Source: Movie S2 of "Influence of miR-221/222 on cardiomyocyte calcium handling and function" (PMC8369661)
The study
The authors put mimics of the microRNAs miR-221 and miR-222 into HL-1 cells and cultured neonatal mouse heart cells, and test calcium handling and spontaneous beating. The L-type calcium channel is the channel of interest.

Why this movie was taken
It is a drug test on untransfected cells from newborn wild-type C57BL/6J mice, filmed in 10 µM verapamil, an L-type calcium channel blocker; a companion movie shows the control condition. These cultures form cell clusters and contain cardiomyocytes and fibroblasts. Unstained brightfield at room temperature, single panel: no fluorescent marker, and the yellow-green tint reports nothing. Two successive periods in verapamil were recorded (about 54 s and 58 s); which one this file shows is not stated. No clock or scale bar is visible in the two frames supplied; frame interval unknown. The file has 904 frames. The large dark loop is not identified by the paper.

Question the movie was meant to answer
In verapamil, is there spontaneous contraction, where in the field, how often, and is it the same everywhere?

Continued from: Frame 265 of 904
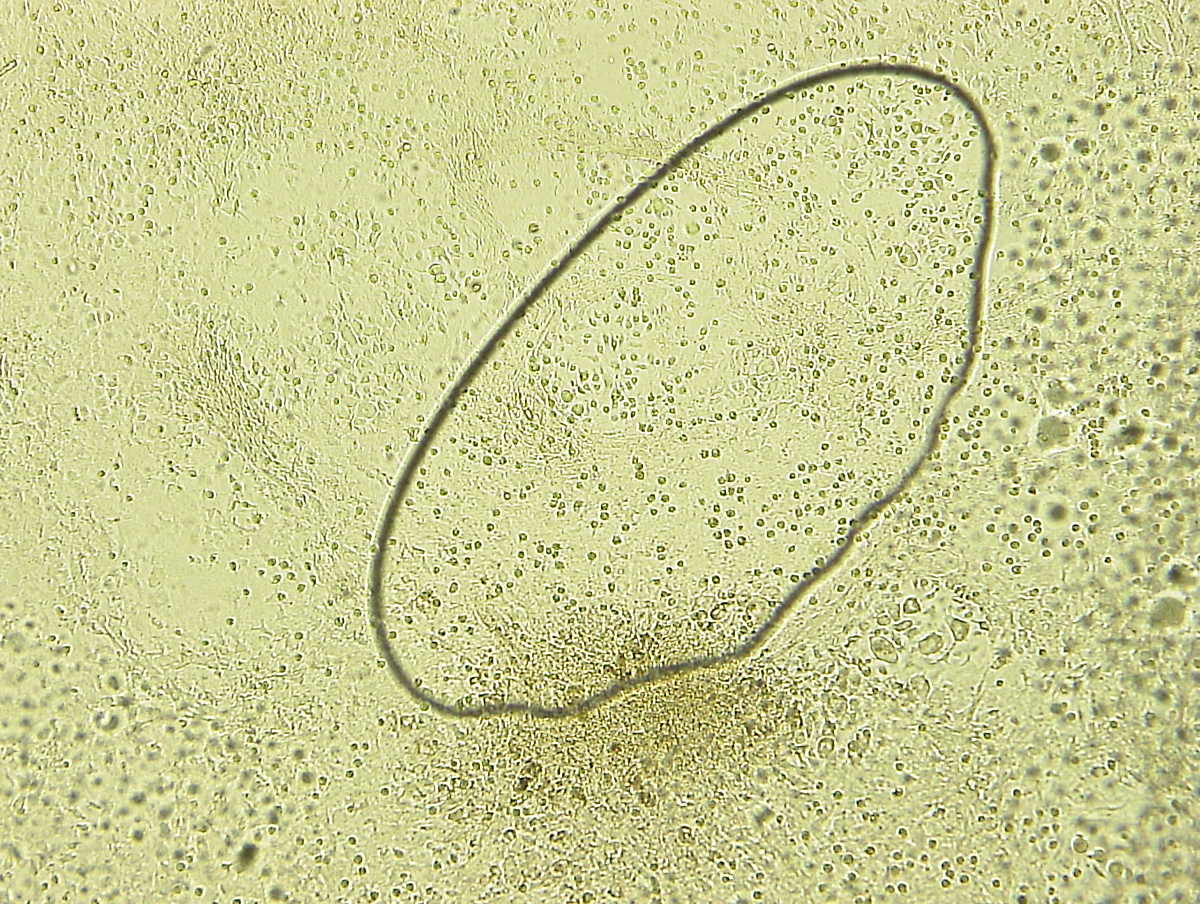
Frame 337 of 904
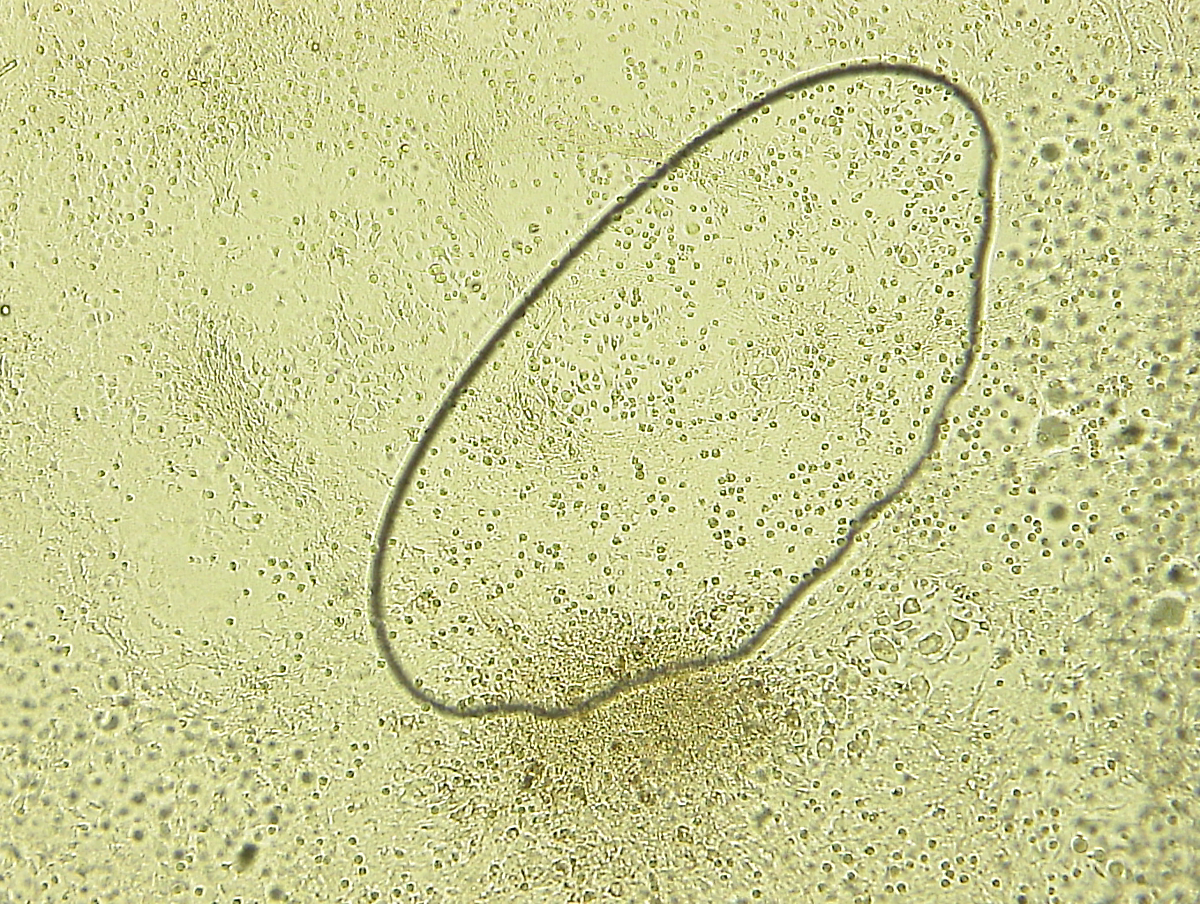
The dense cluster goes on beating, now in clear volleys. One strong contraction comes within a quarter of a second of the start; about 2 s pass with almost no movement; then four twitches follow within about 0.9 s. After another pause of over a second the cluster contracts strongly in the last view. In the quieter moments its cells lie fully relaxed.

Close-packed twitches separated by long pauses suggest an excitable cluster whose drive starts and stops. Verapamil's block deepens with repeated depolarisation and lifts during rest, so a volley may shut itself off and the pause allow recovery. Calcium overload and spontaneous sarcoplasmic reticulum release could give similar grouping, so this remains a guess.

The aligned strand crossing the loop shows no pull, so the cluster's activity does not spread to it. The loose body above the loop has faded from its earlier place and another slips out past the edge of the field, both carried by the medium with no link to a beat.

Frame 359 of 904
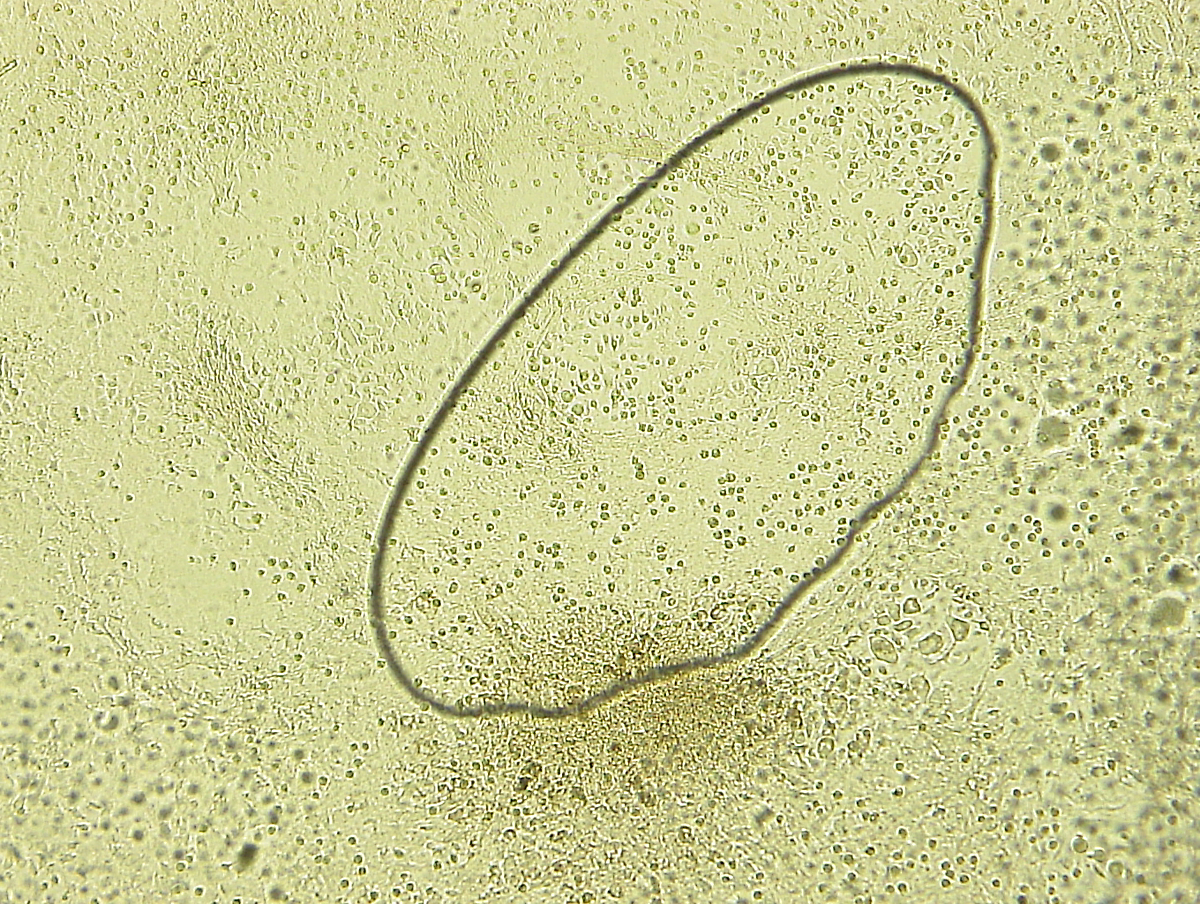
The dense cluster relaxes from one contraction, makes a second almost as strong about 0.6 s later, and then rests. The dark cell body on its outer flank springs out in the first step, makes a small inward move about 0.25 s after the first peak, is pulled in fully again, and is back near its resting place one view later. Between the pulls the cells are relaxed, so this is a short run of twitches rather than one sustained contraction.

The full strength of the second twitch shows that half a second is enough for much of the releasable calcium store and the contractile machinery to recover in these cells, even with L-type entry restricted. The half second or so of quiet that follows is again an ordinary diastole.

The aligned strand crossing the loop shows no pull, so visible shortening remains confined to the cluster.

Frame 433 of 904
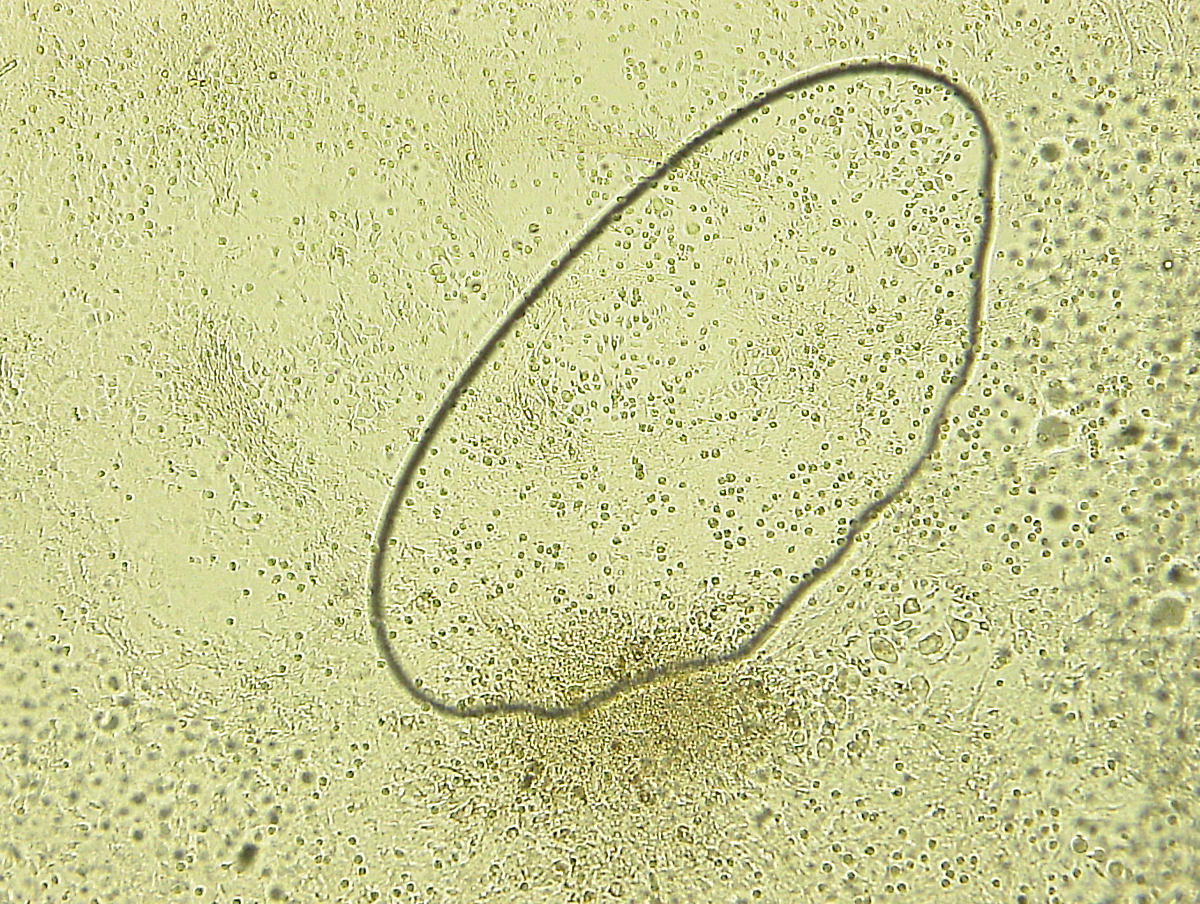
The dense cluster first gives a run of weak twitches, then a long rest, then a strong contraction at the last view. Over about a second its cells pull in four times, at best about half as far as in the strong beats before. They then lie still for about 2.5 s in real time, before the dark cell body on the outer flank and the cells around the whole cluster are drawn in again at roughly full strength.

A strong twitch after a long pause, following weak ones close together, fits recovery at rest: the sarcoplasmic reticulum refills, ryanodine receptors reset, and verapamil's block of L-type channels partly lifts. Views about 0.12 s apart can miss the peak of a brief twitch, so individual strengths are only approximate.

The rhythm is irregular, which argues against a single steady pacemaker driving every beat one for one. The strand crossing the loop shows no matching pull: either excitation does not reach it, or its cells no longer shorten.

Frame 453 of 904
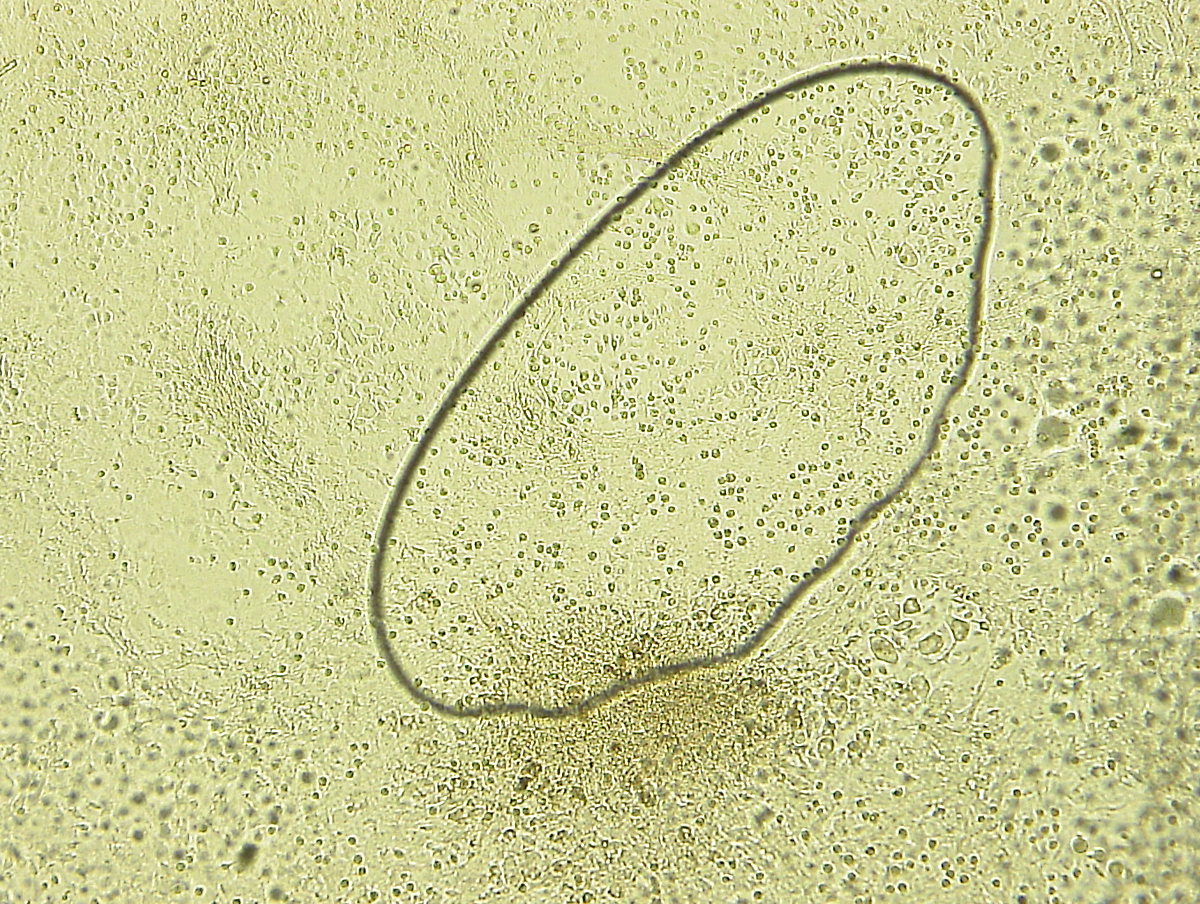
The dense cluster relaxes from its strong contraction and then stays quiet. The dark cell body on its outer flank moves back outward in the first step, about 0.12 s in real time, and the cells show no further full twitch for roughly the next second. This time the contraction stands alone, unlike the volleys seen before, and there is no sustained contracture.

The pattern suggests that its myocytes still clear calcium promptly in verapamil, leaving a long diastole. A pacemaker that fails to reach threshold could produce that pause, as could excitations too weak to trigger visible shortening; the electrical activity itself is not visible here.

The aligned strand crossing the loop does not move during the recoil or the rest, so visible beating remains local. A loose body in the out-of-focus region beyond the loop drifts steadily toward it throughout, probably carried by medium flow, since its motion ignores the cluster's cycle.

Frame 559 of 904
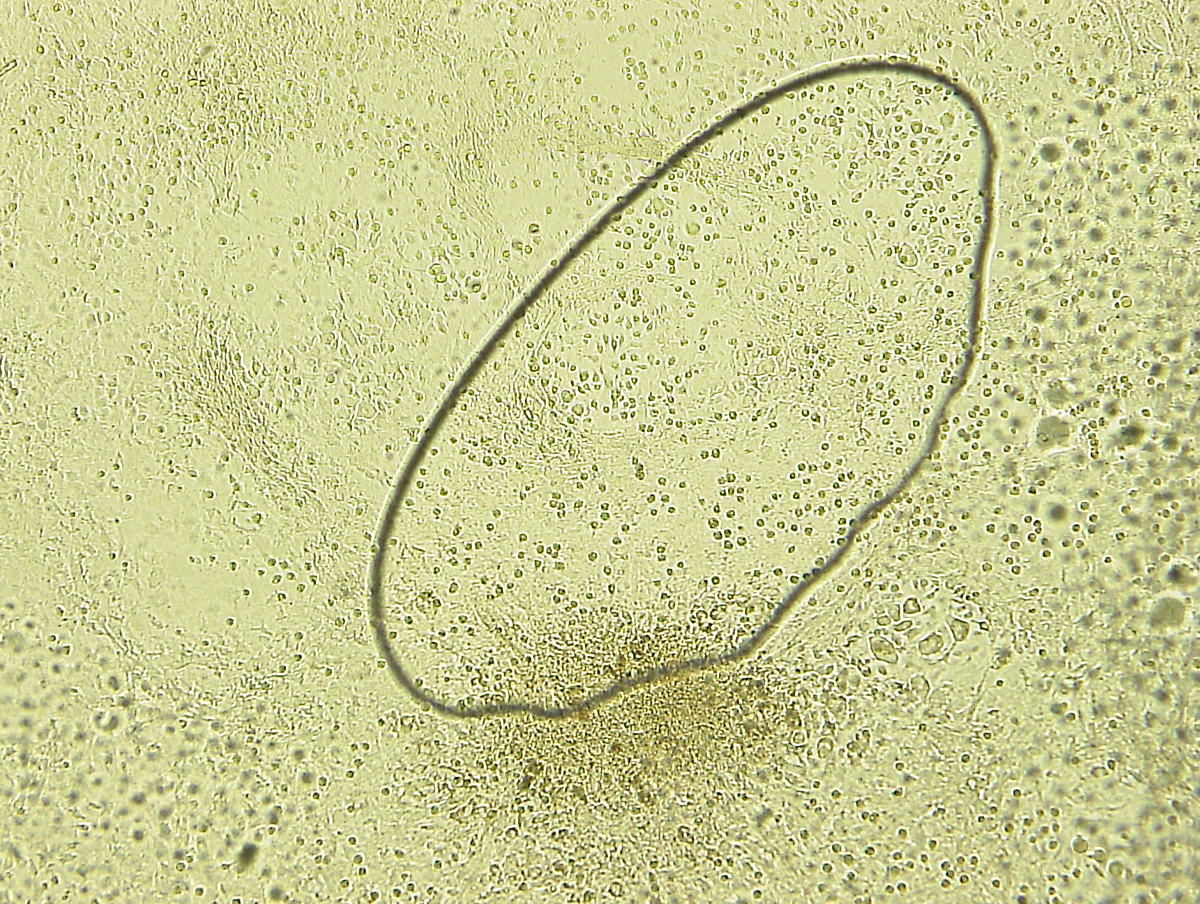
The dense cluster contracts five times over about 6.5 s in real time, in groups separated by rests. Two strong twitches about 0.6 s apart come early; after a rest of just over 2 s, two weaker ones follow about a second apart; and after nearly 2 s more the cluster contracts again in the last view. Counting the strong beat just before this interval, groups now start roughly every 2 to 3 s.

A fairly regular start to each group, with a varying number of twitches inside it, suggests a slow local drive that sometimes fires once and sometimes several times. Verapamil and room temperature could both lengthen the rests. The weaker middle pair may reflect smaller calcium release or fewer myocytes taking part, though views this far apart can also miss a twitch's peak.

The strand crossing the loop and the outer patch that moved at the start of the recording show no matching pull.

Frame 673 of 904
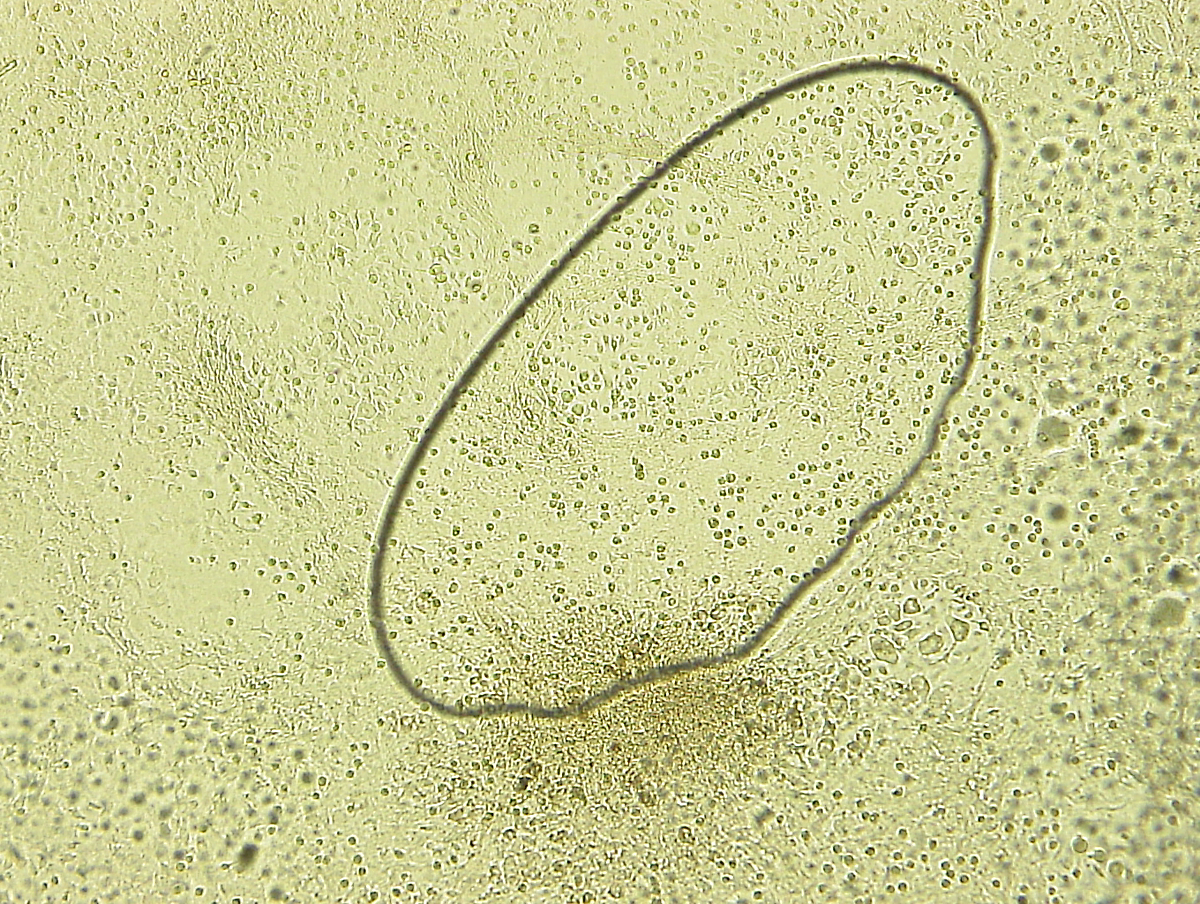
The dense cluster fires three volleys with rests between them. It begins in mid-volley, relaxing and then twitching twice more within about a second; two twitches follow after about 1.5 s, and three more after about another 2 s. It then rests for the last 1.4 s. The first twitches of the three volleys come about 2.5 s apart in real time, so the grouping itself has become rhythmic.

Inside each volley the twitches are about 0.4 to 0.6 s apart and nearly equal in strength, and the cells relax almost fully between them. The myocytes therefore still release and clear calcium quickly; what is interrupted is the drive. Use-dependent block by verapamil, building during a volley and lifting during rest, would fit, as would a pacemaker that hovers around threshold.

The aligned strand crossing the loop and the rounded cells around it keep their positions through all of this, so the volleys stay local.

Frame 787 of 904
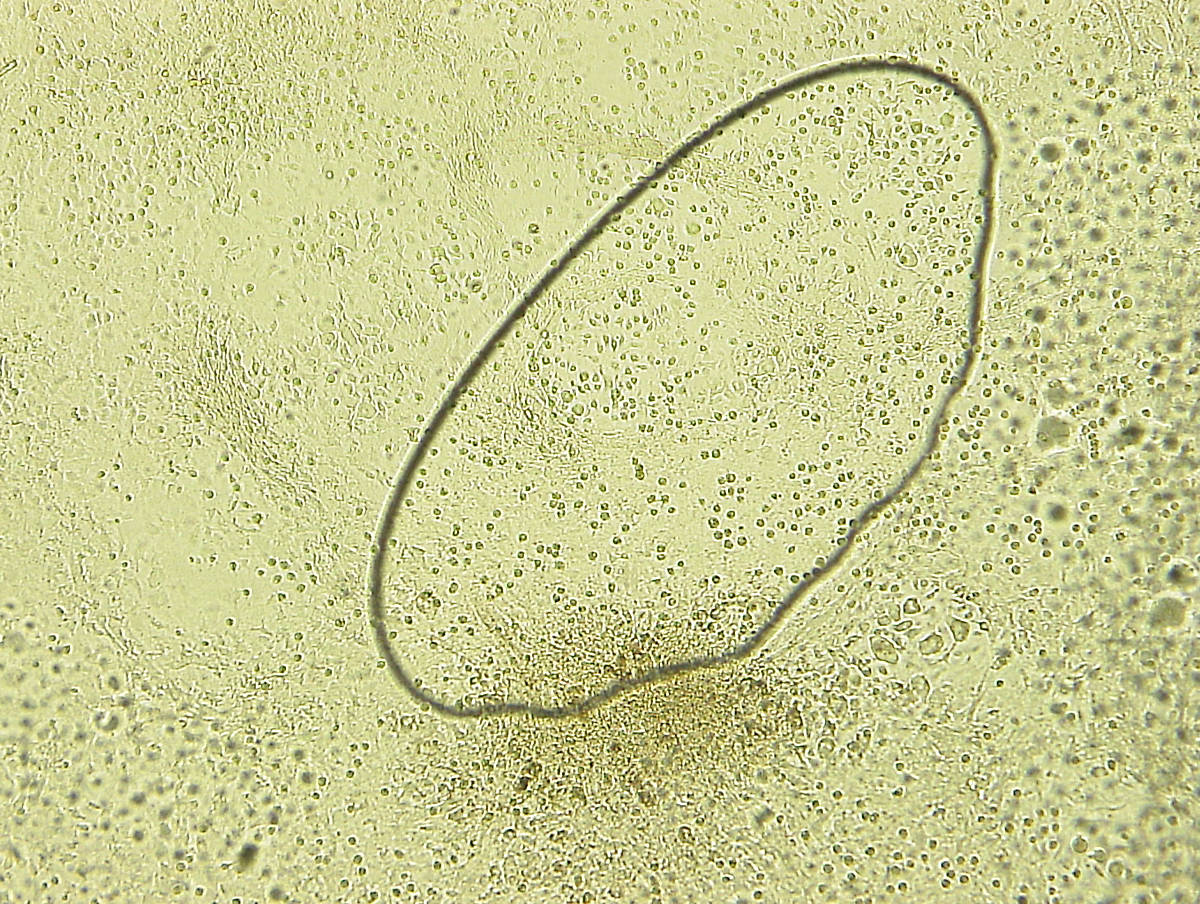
The dense cluster beats on, but its activity is becoming sparser and weaker. A volley of four full twitches in about 1.2 s comes early; a single, somewhat weaker one follows nearly 2 s later; the cluster then lies still for about 3 s. Near the end it gives a twitch well under half as strong as those in the volley, and by the last view it is relaxed again.

Fewer and smaller contractions could mean that verapamil's block is deepening, that less calcium is stored between beats, or that fewer myocytes are being recruited; chance variation cannot be excluded from so few events. The cells do not drift into contracture during the long pause, which suggests that resting calcium stays low enough for the myofilaments to remain relaxed.

The strand crossing the loop and the rounded cells around it hold still, so no second beating site has emerged.

